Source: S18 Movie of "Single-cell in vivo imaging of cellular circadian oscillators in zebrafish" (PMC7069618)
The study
The authors made a transgenic zebrafish line, Tg(nr1d1:VNP), in which the promoter of the clock gene nr1d1 drives a short-lived, nucleus-targeted Venus fluorescent protein (VNP). They follow single cells in living larvae raised under different light conditions.

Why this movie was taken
It is one of two light-dark fish imaged through a day at higher time resolution. It shows the pineal gland of one larva ("LD fish 8"), raised in 12 h light/12 h dark, mounted in agarose and imaged from above by two-photon microscopy every 2 h from 5.0 days postfertilization (ZT0, lights on). Green is presumably VNP. The 12 panels in a row are the 12 image stacks, probably earliest at left, though the caption does not give the order. Playing the movie appears to step through the planes of all stacks together, so movie frames are depth, not time. Stacks were aligned by computer before cell tracing, which may explain tilted or black edges. No scale bar, clock or plane spacing is given.

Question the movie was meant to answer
Does reporter brightness in individual pineal cells change over the day, and how do cells compare with one another?

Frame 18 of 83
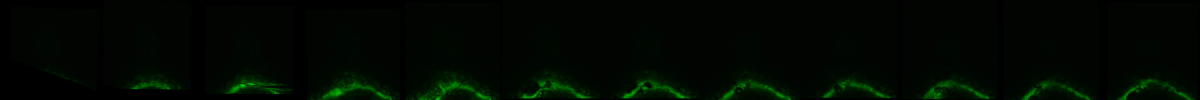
The larval zebrafish pineal is a small photoreceptive organ under the skull roof, built mainly of rod- and cone-like photoreceptors plus projection neurons [PMC4958332]. From other work, its cells sense light directly, carry their own clocks and drive a melatonin rhythm [PMC5147766]. In each clock, Clock/Bmal proteins activate their own repressors, and also nr1d1, whose protein (Rev-erbα) represses Bmal1, at least in mammals [PMC3066191]. Here the nr1d1 promoter drives VNP; because VNP is short-lived, nuclear brightness should follow recent promoter activity, lagging by the time needed to make, mature and degrade the protein. The twelve panels sample one light-dark-raised larva every 2 h, so comparing the same nucleus between panels can test whether its reporter cycles, and in step with its neighbours. Stepping through frames only changes depth.

At this plane no pineal nuclei stand out: the central tissue is almost dark at every time point, even in the close-up. The strong signal is a continuous arched band at the tissue margin. It is probably a curved surface layer cut obliquely, either skin or the outermost layer of the brain, and its signal could be VNP or autofluorescence. The band is nearly missing from the presumed ZT0 panel, but a tilted, cropped edge cuts through that region, so this is not evidence of low clock output. The plane lies outside the main group of VNP-positive pineal cells, so their rhythm cannot be judged yet.

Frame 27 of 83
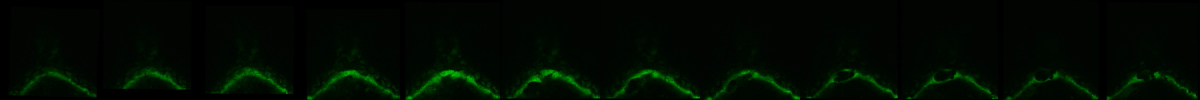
As the focal plane moves through the larva, the first faint cell-like signals appear in the dark central tissue. They are probably the outermost VNP-positive pineal nuclei, or glow from nuclei just out of focus. They are easiest to see in the presumed ZT6–ZT10 panels and almost absent from ZT20–ZT22, as expected if nr1d1 promoter output falls toward night. The marginal band also dims in those later panels, however, so a difference in depth or detection could explain both, and no single nucleus can yet be followed.

The band stays continuous, but a fringe of small, faint rounded bodies lines its outer side. These are probably surface-layer cells, though their identity is uncertain. The presumed ZT0 panel now has a full arch, supporting cropping as the reason it was missing. From about ZT10 dark ovals rimmed by signal interrupt the band; none is as clear at ZT0–ZT6, and by ZT16–ZT20 one sits near the midline. Because they come and go between time points, they are more likely unlabelled cells that moved, or fluid spaces that opened, than fixed anatomy.

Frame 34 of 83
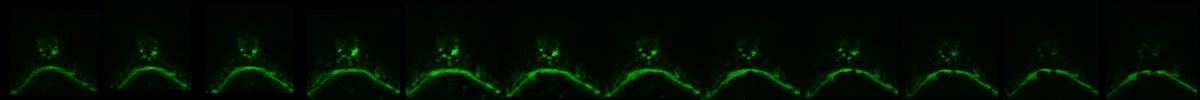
Individual pineal cells now resolve as rounded, VNP-positive nuclei, confirming that the faint signals seen earlier included out-of-focus glow from nuclei just beyond that plane. Neighbouring cells differ strongly in reporter level: in the presumed ZT8 close-up, one nucleus, or a tight pair, far outshines the rest of a small cluster. This could reflect cell type, clock amplitude, reporter copy activity or how squarely each nucleus is cut.

The same cluster recurs in most panels. It is brightest around presumed ZT6–ZT8 and very weak by ZT20–ZT22. The marginal band stays visible but also dims toward night, so it cannot be used as a fixed reference. The cluster fades more than the band, so a fall in nr1d1 promoter output is likely, and the earlier rise argues against bleaching alone. Residual depth mismatch matters here, however: matching tissue in this shallow part of the organ lies about two planes deeper at ZT20–ZT22 than at ZT8, enough to hide nuclei that are only just entering. The ZT16 nuclei also look brighter than those at ZT14, and the ZT22 panel shows a different, diffuse pattern. VNP lag would put peak promoter activity before peak brightness.

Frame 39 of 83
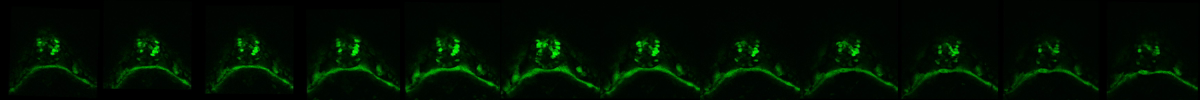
Deeper in the organ, the pineal shows its architecture: VNP-positive nuclei form two flanking columns around a darker core, with weaker nuclei closing the side nearest the marginal band. This fits the known pineal vesicle, where photoreceptor cell bodies surround a lumen filled by their outer segments, though unlabelled cells could also leave the core dark. The added nuclei enter by depth, not by switching on. The brightest patch, which I called one nucleus or a tight pair, looks lumpy enough here to hold several packed nuclei, so part of its apparent excess was crowding.

Similar columns recur at most time points, strongest around presumed ZT8–ZT12 and weaker by ZT20–ZT22. Late nuclei are now visible, however, so depth mismatch exaggerated the earlier near-disappearance. The remaining dimming still fits falling nr1d1 promoter output. Yet the presumed ZT0 nuclei are clearly brighter than those at ZT22, so a rhythm would require a dawn rise, and no next-morning stack tests this; some bleaching remains possible.

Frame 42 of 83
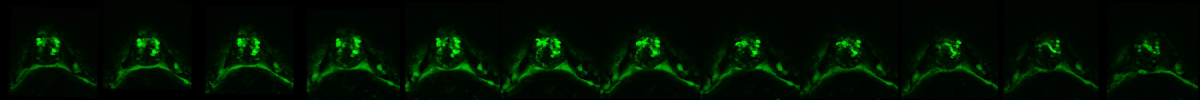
Pineal cells sit at staggered depths in the vesicle wall, so a single plane misranks their reporter levels. At presumed ZT14, two nuclei at the end of one column farthest from the marginal band go from dim to among the brightest within three planes, while a round nucleus in the opposite column fades. Real cell-to-cell differences therefore need each nucleus measured through its full depth. The core stays dark while the wall thickens away from the band. The weak nuclei nearer the band fade, and some look flattened, perhaps a different cell type or just cut edge-on.

Across the day, presumed ZT0–ZT12 panels hold crowded, bright columns, whereas by ZT18–ZT22 fewer cells remain bright, still consistent with lower nr1d1 promoter output at night. As the nuclei dim, a sinuous streak stands out across the organ, plainest at ZT18–ZT20. It is one smooth, unbroken strip several nuclei long, so it is probably not a row of nuclei. An elongated cell or process filled with VNP, or an autofluorescent fibre, would fit better, and earlier in the day the crowded nuclei could simply hide it.

The marginal band thins centrally and thickens to either side, as expected of a curved layer sliced deeper.

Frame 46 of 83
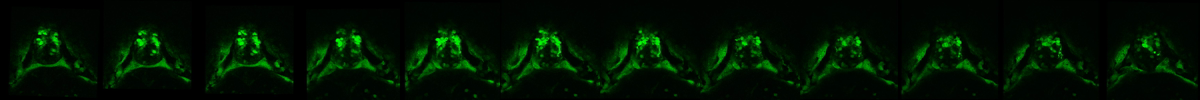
The pineal vesicle's strongest VNP-positive nuclei now concentrate at the end farthest from the marginal band. In the presumed ZT8 close-up, a dimmer group appears beyond that end, while the round nucleus bordering the core fades. These cells enter and leave by depth. The core is not wholly unlabelled: a weak, round nucleus emerges inside its edge. Thin strands now trace the side walls, probably elongated nuclei cut edge-on, or VNP spilling into the cell bodies of strong expressers.

The marginal layer opens at the midline, leaving a few dim, nucleus-like bodies by the gap. Diffuse tissue of unknown identity appears alongside the organ, beyond a dark cleft.

The bright cells are already strong by presumed ZT2–ZT4, change little through ZT12, and are weaker from ZT14 on, although the bright area is largest at ZT8–ZT10. The sinuous streak of ZT18–ZT20 shifts along its length from plane to plane and then breaks up and leaves, as a single oblique strand would. Flanking tissue remains visible in those panels but dims as well, so a fall in nr1d1 promoter output probably accounts for much of the weaker pineal, without excluding some loss of detection.

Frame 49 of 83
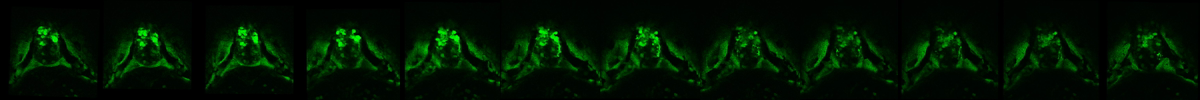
The pineal's strong reporter cells are now confined to two clusters at the end farthest from the marginal band, while the rest of the vesicle wall holds weak or unlabelled cells. At presumed ZT8, the group beyond that end, which I called dimmer, becomes as bright as its neighbours within three planes, so its weakness was only depth. One column breaks into separate nuclei as the crowding thins. A round nucleus beside the core stays weak through all four planes, so its low VNP is not a grazing cut. It is probably a cell with low nr1d1 promoter output or a different phase. The side-wall strand also persists, suggesting an upright, sheet-like structure or a stack of thin cells rather than one nucleus cut edge-on.

Across time points, the clusters stay bright through presumed ZT12 and are much weaker from ZT14. The tissue at ZT12 and ZT14 lines up to within about one plane, so stack offset can explain little of this step. Falling promoter output fits it best.

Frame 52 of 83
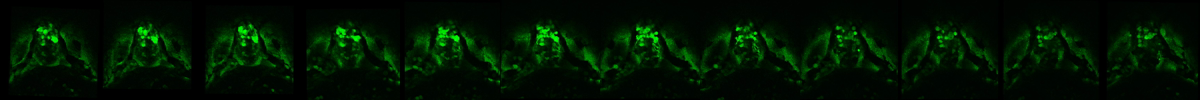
The pineal's strongest reporter cells now bridge the midline at the end farthest from the marginal band. At presumed ZT14, a diffuse patch between the columns sharpens over three planes into a row of bright nuclei, closing the vesicle wall around the dark core. Nuclei in one column brighten too, while one compact, round nucleus stays bright throughout, so its high VNP is not just a lucky cut.

These deeper ZT14 nuclei narrow the gap with ZT12, from about 30% three planes earlier to about 15% here, although the two stacks are closely aligned. The size of the step therefore depends on which cells are in section, as expected if some pineal cells lower their nr1d1 promoter output sooner than others. The weaker clusters from ZT16 onward fit a continuing night-time fall.

The side-wall strand opens into a lacy mesh with dark gaps, unlike a nucleus-targeted signal. It is perhaps VNP in cell bodies or non-reporter fluorescence, so I would leave it out of nuclear rhythm measurements.

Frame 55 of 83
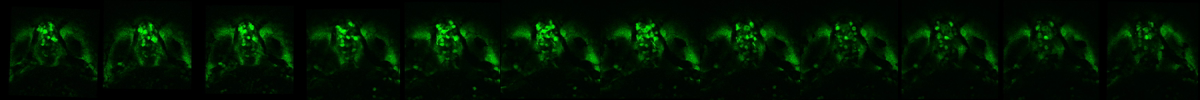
The focal plane now seems to be leaving the pineal lumen for the cells beneath it. At presumed ZT12, a second rounded nucleus emerges beside the bright oval one in the core, and weaker bodies persist nearer the marginal band. These may belong to the vesicle floor, although their cell type is unknown. At the opposite end, the outermost VNP-positive group strengthens, while a compact nucleus in one column fades steadily over three planes. Both changes are depth, not promoter switching. The new core nucleus stays dimmer than its partner as it comes into focus, but only deeper planes can show whether its nr1d1 promoter output is really lower.

The side-wall mesh shrinks to a few strands over diffuse signal, still unlike nuclei.

Pineal nuclei remain crowded and bright at ZT6–ZT12 but sparser and dimmer at ZT16–ZT22. The ZT2–ZT4 nuclei are as bright as those at midday, with fewer bright cells in section at ZT0–ZT2. The whole set fits promoter output that is already high soon after lights on and falls at night.

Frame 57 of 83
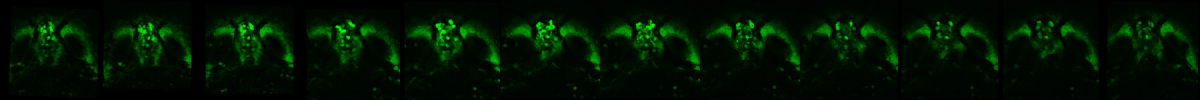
The focal plane is passing out of the pineal's side columns and into deeper wall and core cells. At presumed ZT8, the large round nucleus in one column shrinks and dims over three planes, and two nuclei in the opposite column fade. This is loss by depth, not promoter shutdown. The compact pairs at the end farthest from the marginal band stay bright throughout, so their high VNP is probably real strong nr1d1 promoter output. In the core, a second nucleus sharpens yet remains dimmer than its neighbour. If these are the same two cells seen at ZT12, their difference is probably a lasting one in output level.

The tissue flanking the organ brightens with depth at most time points because it belongs to the same sloping layer as the marginal band: each deeper plane cuts that layer farther toward the pineal's bright end. The layer dips beneath the pineal rather than covering it, so it is more likely the outer layer of the brain than skin. Its signal is also weaker at ZT18–ZT22 than at midday. That could be VNP under its own nr1d1 rhythm or poorer detection, so it is not a neutral reference for the pineal.

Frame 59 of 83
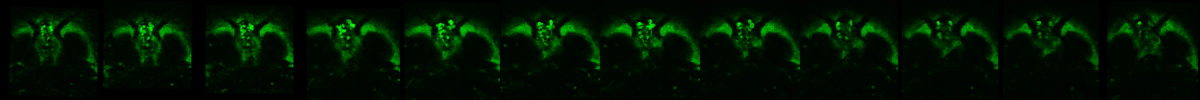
The pineal vesicle narrows as the focal plane passes below more of its wall. At presumed ZT10, an isolated round nucleus on one flank fades into diffuse signal within two planes, and the core nuclei dim and shrink. These are losses by depth. The group at the far end stays bright, including an elongated body, probably two nuclei in line, again suggesting strong nr1d1 promoter output. A thin curved strand beside the column fades too, perhaps a cell process or a flattened cell.

Diffuse tissue strengthens beside the organ, more on one side from ZT8 onward. This could be tilt or genuine asymmetry: in other work the parapineal sits to one side of the pineal and the flanking habenulae are left-right asymmetric [PMC4958332], but nothing here identifies them. The flanking arch, still part of the sloping surface layer, is smooth and without resolved nuclei, so it may hold little nuclear VNP and be partly neuropil or autofluorescence. If so, its dimming at ZT18–ZT22 would point to some loss of detection alongside lower promoter output in the small, faint pineal nuclei.

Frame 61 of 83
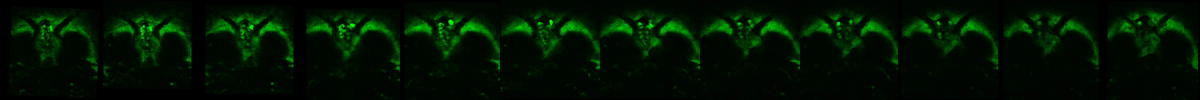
The pineal is thinning out at this depth to a few deep wall cells. At presumed ZT8, one round nucleus at the far end stays bright through all three planes while the smaller bodies beside it fade. This marks it as one of the organ's strongest nr1d1 reporter cells rather than a chance cut. One column remains a chain of shrinking nuclei, and the core cells nearly disappear, all by depth.

Around them, diffuse tissue tapers to a point at the opposite end, and more appears beyond the far end, across a dark gap. This is probably brain beneath the pineal, with the gap perhaps a brain boundary or fluid space. The flanking arch broadens and shows faint streaks but no clear nuclei, still consistent with neuropil.

At ZT0–ZT4 this lower tissue forms two strands, whereas by ZT22 it is a broad diffuse patch, so the stacks differ somewhat in tilt. Around the pineal itself, however, matching tissue lies within about two planes at all time points, too little to account for how few nuclei stay bright at ZT20–ZT22.

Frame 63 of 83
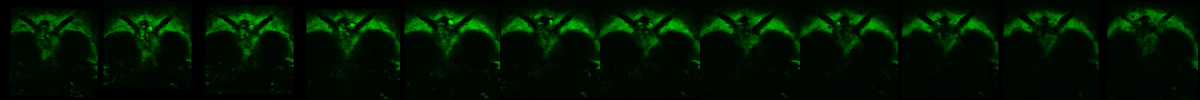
The pineal is nearly out of the section, leaving its lower wall cells behind. At presumed ZT8, the chain of nuclei in one column fades together over three planes, so these cells probably end at a similar depth. One dim body beside them fades less and may lie deeper. The strong far-end nucleus shrinks but stays bright. Because axial blur makes bright nuclei outlast dim ones, its persistence alone is weaker evidence of high nr1d1 promoter output than I suggested; its high peak brightness is better evidence.

Around the organ, the flanking arch broadens and turns grainy with small dark spots, while tissue beyond the far end strengthens across a sharp oblique cleft. Both are further cuts through the sloping surface layer, which here rims a rounded, poorly labelled lobe on either side of the pineal. In other work the habenulae flank the pineal [PMC4958332], so these lobes may be habenular, with the cleft separating them from the neighbouring brain region, but no marker identifies them.

Few pineal nuclei remain after ZT12, but those at ZT16 fade with depth here too, so these planes add little about the rhythm.

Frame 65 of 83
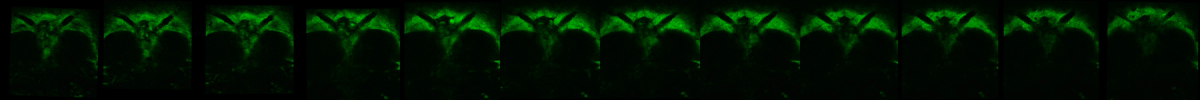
The last strong pineal nuclei drop out of section, leaving mostly surrounding brain. At presumed ZT12, the bright pair beside the cleft loses much of its signal within one plane, the oval nucleus in the dark space fades to a trace, and the two small core nuclei disappear. This is the lower edge of the reporter-positive population, not nr1d1 promoter shutdown.

A rounded lobe on one side of the tapering midline tissue dims more slowly and shows no clear nuclei. It may be neuropil, perhaps habenular, but nothing here identifies it. Beyond the far end, tissue strengthens and joins across the midline. The cleft I described as single is one of a roughly mirror-image pair, which strengthens the case for a boundary between brain regions.

Several nuclei survive at presumed ZT2 but almost none at ZT20–ZT22. Matching tissue here lies within about one plane, so offset alone is unlikely to explain this. Dimmer nuclei also drop below detection sooner as they leave focus, so lower night-time reporter levels would produce the same picture.

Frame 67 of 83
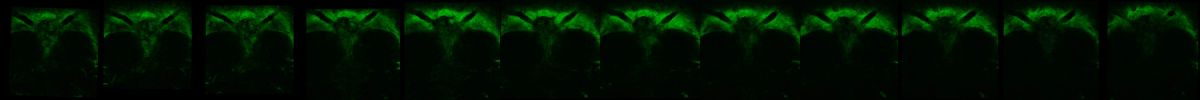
The focal plane has now passed below nearly all the VNP-positive pineal cells. At presumed ZT2, the elongated nucleus near the far end and the compact core nucleus both weaken, then dissolve into diffuse signal within two planes, and the last strong far-end body at ZT8 nearly disappears. This is loss by depth. With so few pineal cells left, the remaining ZT2 versus ZT20–ZT22 difference adds little, and without a next-morning stack it should not be counted as a dawn rise in nr1d1 promoter output.

The tapering midline tissue outlasts the nuclei as two diffuse limbs around a small dark space. The rounded body at its tip is broader than the nuclei and loses its outline gradually, so it is probably neuropil or a cell group. The flanking arch also dims near the midline, while tissue beyond the paired clefts stays strong, as expected of a layer that slopes toward that end. Poorer detection at depth may contribute.

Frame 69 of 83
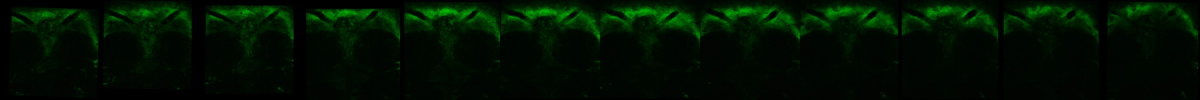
The section is now in brain beneath the pineal, with no clear strong VNP-positive nucleus left at any time point. These planes therefore say almost nothing about the pineal rhythm, and the faint midline tissue at ZT18–ZT22 should not be read as night-time repression.

At presumed ZT8, small rounded bodies become easier to make out between the inner ends of the paired clefts as diffuse signal around them fades. They are probably dim cell bodies or nuclei, perhaps habenular, so this midline tissue is unlikely to be only neuropil, as I had leaned toward. A brighter body beside the cleft fades over both planes, again by depth.

The flanking arch dims most along the side facing the dark lobe, whose sharp border softens, while its outer rim and tissue beyond the cleft persist. A curved neuropil layer sloping outward with depth would do this, although light loss through overlying tissue could contribute. The cleft narrows but stays dark, still consistent with a brain boundary or fluid space.

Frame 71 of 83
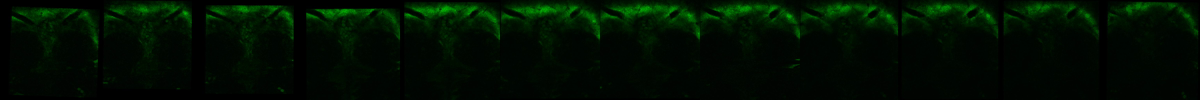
The plane continues down through brain beneath the pineal, with no strong VNP-positive pineal nucleus in view, so the changes again reflect anatomy rather than nr1d1 promoter activity. At presumed ZT12, the long cleft closes from its inner end within one plane, leaving a short, blunt dark slot enclosed by signal. That fits a fluid-filled recess or a vessel sloping outward with depth better than the simple boundary between brain regions I favoured. The tissue between it and the dark lobe dims steadily, while small rounded bodies at the midline become crisper, strengthening the case for cells there, still unidentified.

The cleft also offers a depth gauge the clock should not alter. It is already a short oval in most panels from ZT14 onward and almost lost at ZT22, so these planes cut relatively deeper in the later stacks. The surface layer at this end agrees, lying two to three planes shallower at ZT20–ZT22 than at midday. This is mainly tilt: around the pineal the stacks match within about two planes, so offset can distort single-plane comparisons there but not remove bright nuclei throughout the organ.

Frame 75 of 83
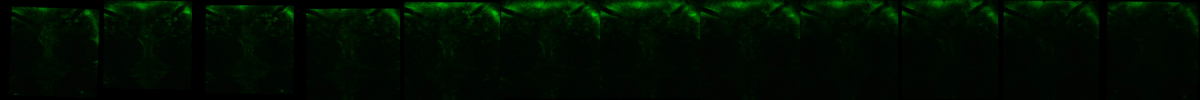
Beneath the pineal, a separate group of reporter-positive brain cells comes into section. In the presumed ZT6 close-up, three or four rounded bodies emerge beside the inner end of one cleft over the last three planes, becoming compact and well separated. Their shape suggests VNP-positive nuclei, and zebrafish cells outside the pineal are known to carry clocks, but their identity is unknown. They appear by depth, not promoter switching. Similar bodies show in several daytime panels and only faintly later; with the offset between stacks, that is no measure of their rhythm.

The small midline bodies, which had lined a narrow dark space in two rows, fade together, so that cell group is shallow. Farther from the clefts, the midline tissue hollows into two thin, roughly parallel strands, while an oblique strand beside them persists through all five planes. Such upright, paired sheets could line a ventricle or border a vessel, with weak VNP or autofluorescence. The tissue beyond the clefts also dims, partly perhaps from light loss at depth.

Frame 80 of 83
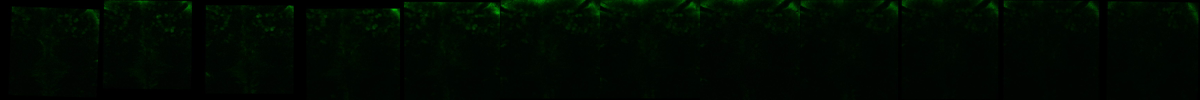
The brain beneath the pineal holds a larger, two-sided population of VNP-positive cells than the small group I described earlier. At presumed ZT8, rounded nuclei sit like beads along the inner end of one cleft. As the plane descends, more appear farther from it, including a tight pair that sharpens from faint blurs into bright bodies, and others emerge across the midline. This is depth, not promoter switching. Cells lining the cleft would suit the border of a ventricle or vessel, but their identity stays unknown.

The paired midline strands and the oblique one fade strongly, so these sheets end near here or lose too much light to be seen clearly.

These deep nuclei stand out most at presumed ZT4 and have lost roughly half their contrast by ZT12, when the pineal is still close to its daytime brightness; from ZT14 they are fainter still. An earlier fall in nr1d1 promoter output in these brain cells is possible. They are dim and deep, however, so a modest loss of light would weaken them more noticeably than the bright pineal cells and could produce the same difference.

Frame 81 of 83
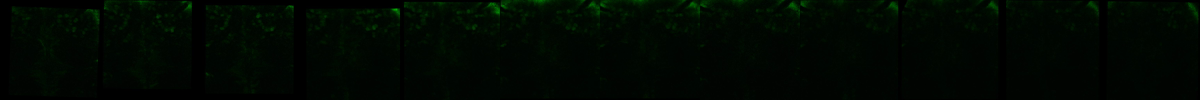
Little changes in this one-plane step through the brain beneath the pineal. At presumed ZT10, one oval nucleus near the cleft becomes slightly crisper while a small body beside it and an elongated one farther away weaken. Such opposite changes between close neighbours fit VNP-positive cells at staggered depths, not a shared change in nr1d1 promoter output. A bright elongated body away from this group hardly changes, and could be a flattened nucleus or two touching ones.

With the signal amplified, compact bodies near the clefts recur at all time points, including ZT14–ZT22, so the late cells are dim rather than gone: their contrast there is about a third to a half of its daytime level. Branching midline strands are clear at ZT0–ZT4 and weaken gradually later in the day. Because unidentified, non-nuclear-looking tissue weakens too, light loss or bleaching could contribute alongside a clock rhythm.

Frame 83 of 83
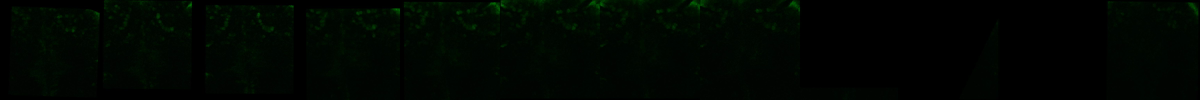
The brain cells beneath the pineal have not shut down at presumed ZT16–ZT20: their image stacks simply end. ZT20 is already blank one plane earlier, ZT18 is cut obliquely, and at ZT16 compact VNP-positive nuclei still sit beside the cleft one plane before that panel empties. In that plane one nucleus in the cluster strengthens while a nearby pair dims, again as expected of staggered cells. The oblique cut suggests that alignment tilted the stacks in depth, so some of the offset I invoked may already have been corrected, though the cleft's changing shape implies that some remains.

At ZT2–ZT4 the nuclei form curved rows on both sides of the midline, perhaps bordering a ventricle or vessel, while the midline strands at ZT0 fade with depth.

Overall, pineal cells clearly differ in reporter level, and their late-day dimming probably includes lower nr1d1 promoter output. With one day and no next-dawn stack, a repeating rhythm is not established here.

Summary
The pineal vesicle consists of crowded VNP-positive nuclei around a darker core, probably the lumen. From other work, its cells are mostly photoreceptors [PMC4958332] with their own clocks [PMC5147766], in which Clock/Bmal activates nr1d1 and, at least in mammals, Rev-erbα represses Bmal1 [PMC3066191]. Short-lived VNP should report recent nr1d1 promoter output, with a lag. Movie frames step through depth; time runs across the panels, assuming earliest first. The marginal band (frame 18), the flanking arch and the tissue beyond the clefts are successive cuts through one sloping layer that dips beneath the pineal, so it is probably the brain's outer layer rather than skin. Pineal nuclei appear from about frame 34 in two flanking columns, with the strongest at the end farthest from the band (frames 46–59). Their reporter rises from ZT0, is high by ZT2–ZT4, stays high to ZT12 and falls steadily to ZT22. Below about frame 67 the section passes into probable brain, where a separate, two-sided group of VNP-positive nuclei appears (frames 75–83). Blank panels at ZT16–ZT20 in the last frame are ends of stacks, not reporter shutdown.

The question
Largely yes, for one day. Measured through their full depth, the thirty brightest pineal nuclei average 148 (of 255) at ZT0, 177–191 at ZT2–ZT12, 164 at ZT14 and 123 at ZT22. Stack offset is not the cause: around the pineal, matching tissue lies within about two planes at all time points. Most nuclei can be followed between panels. Of 32 points linked by automatic matching, mostly pineal nuclei, 28 peak between ZT4 and ZT12 and 23 are lowest at ZT18–ZT22, with a median correlation between pairs of about 0.7, so the cells change broadly together. They also differ: one strong nucleus falls from about 230 to 40 by ZT18, while another nearby stays near 200 all day. General detection loss could not easily do that, although crowding and saturation make individual amplitudes and phases approximate. The surface layer also rises to ZT8 and then loses about a third, so shared rhythm or changing detection cannot be fully separated, but the early rise excludes bleaching alone. The companion light-dark fish rises and falls similarly, peaking near ZT12. Without a next-dawn stack, a repeating rhythm is not established here.

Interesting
1. Strong reporter cells concentrate at one end of the pineal: nuclei there average about 1.2–1.6 times those at the other end at every time point. This could mark a cell subtype or a regional difference in clock output. I am fairly sure of the pattern, but not its cause. Photoreceptor and projection-neuron markers would test it.

2. VNP-positive nuclei beneath the pineal form curved rows beside paired clefts (frames 75–83). They could be ventricle-lining or vessel-associated cells with their own clocks. Their contrast has roughly halved by ZT12, while the pineal is still near its daytime level. I am fairly sure they are nuclei, but unsure of their identity; an earlier fall in output is possible, but light loss could mimic it. Glial, neuronal and vessel markers, followed by tracing over several days, would help.

3. Some signal is not nuclear, although VNP is nucleus-targeted: the sloping surface layer, the side-wall mesh, and a smooth, unbroken strand several nuclei long that stands out across the pineal at ZT18–ZT20 (frames 40–44). The strand could be a VNP-filled cell or process that outlasts its neighbours' dimming, or an autofluorescent fibre. I am confident it is continuous, but not of its source. Imaging non-transgenic siblings, with a nuclear counterstain and spectral separation, would distinguish these.

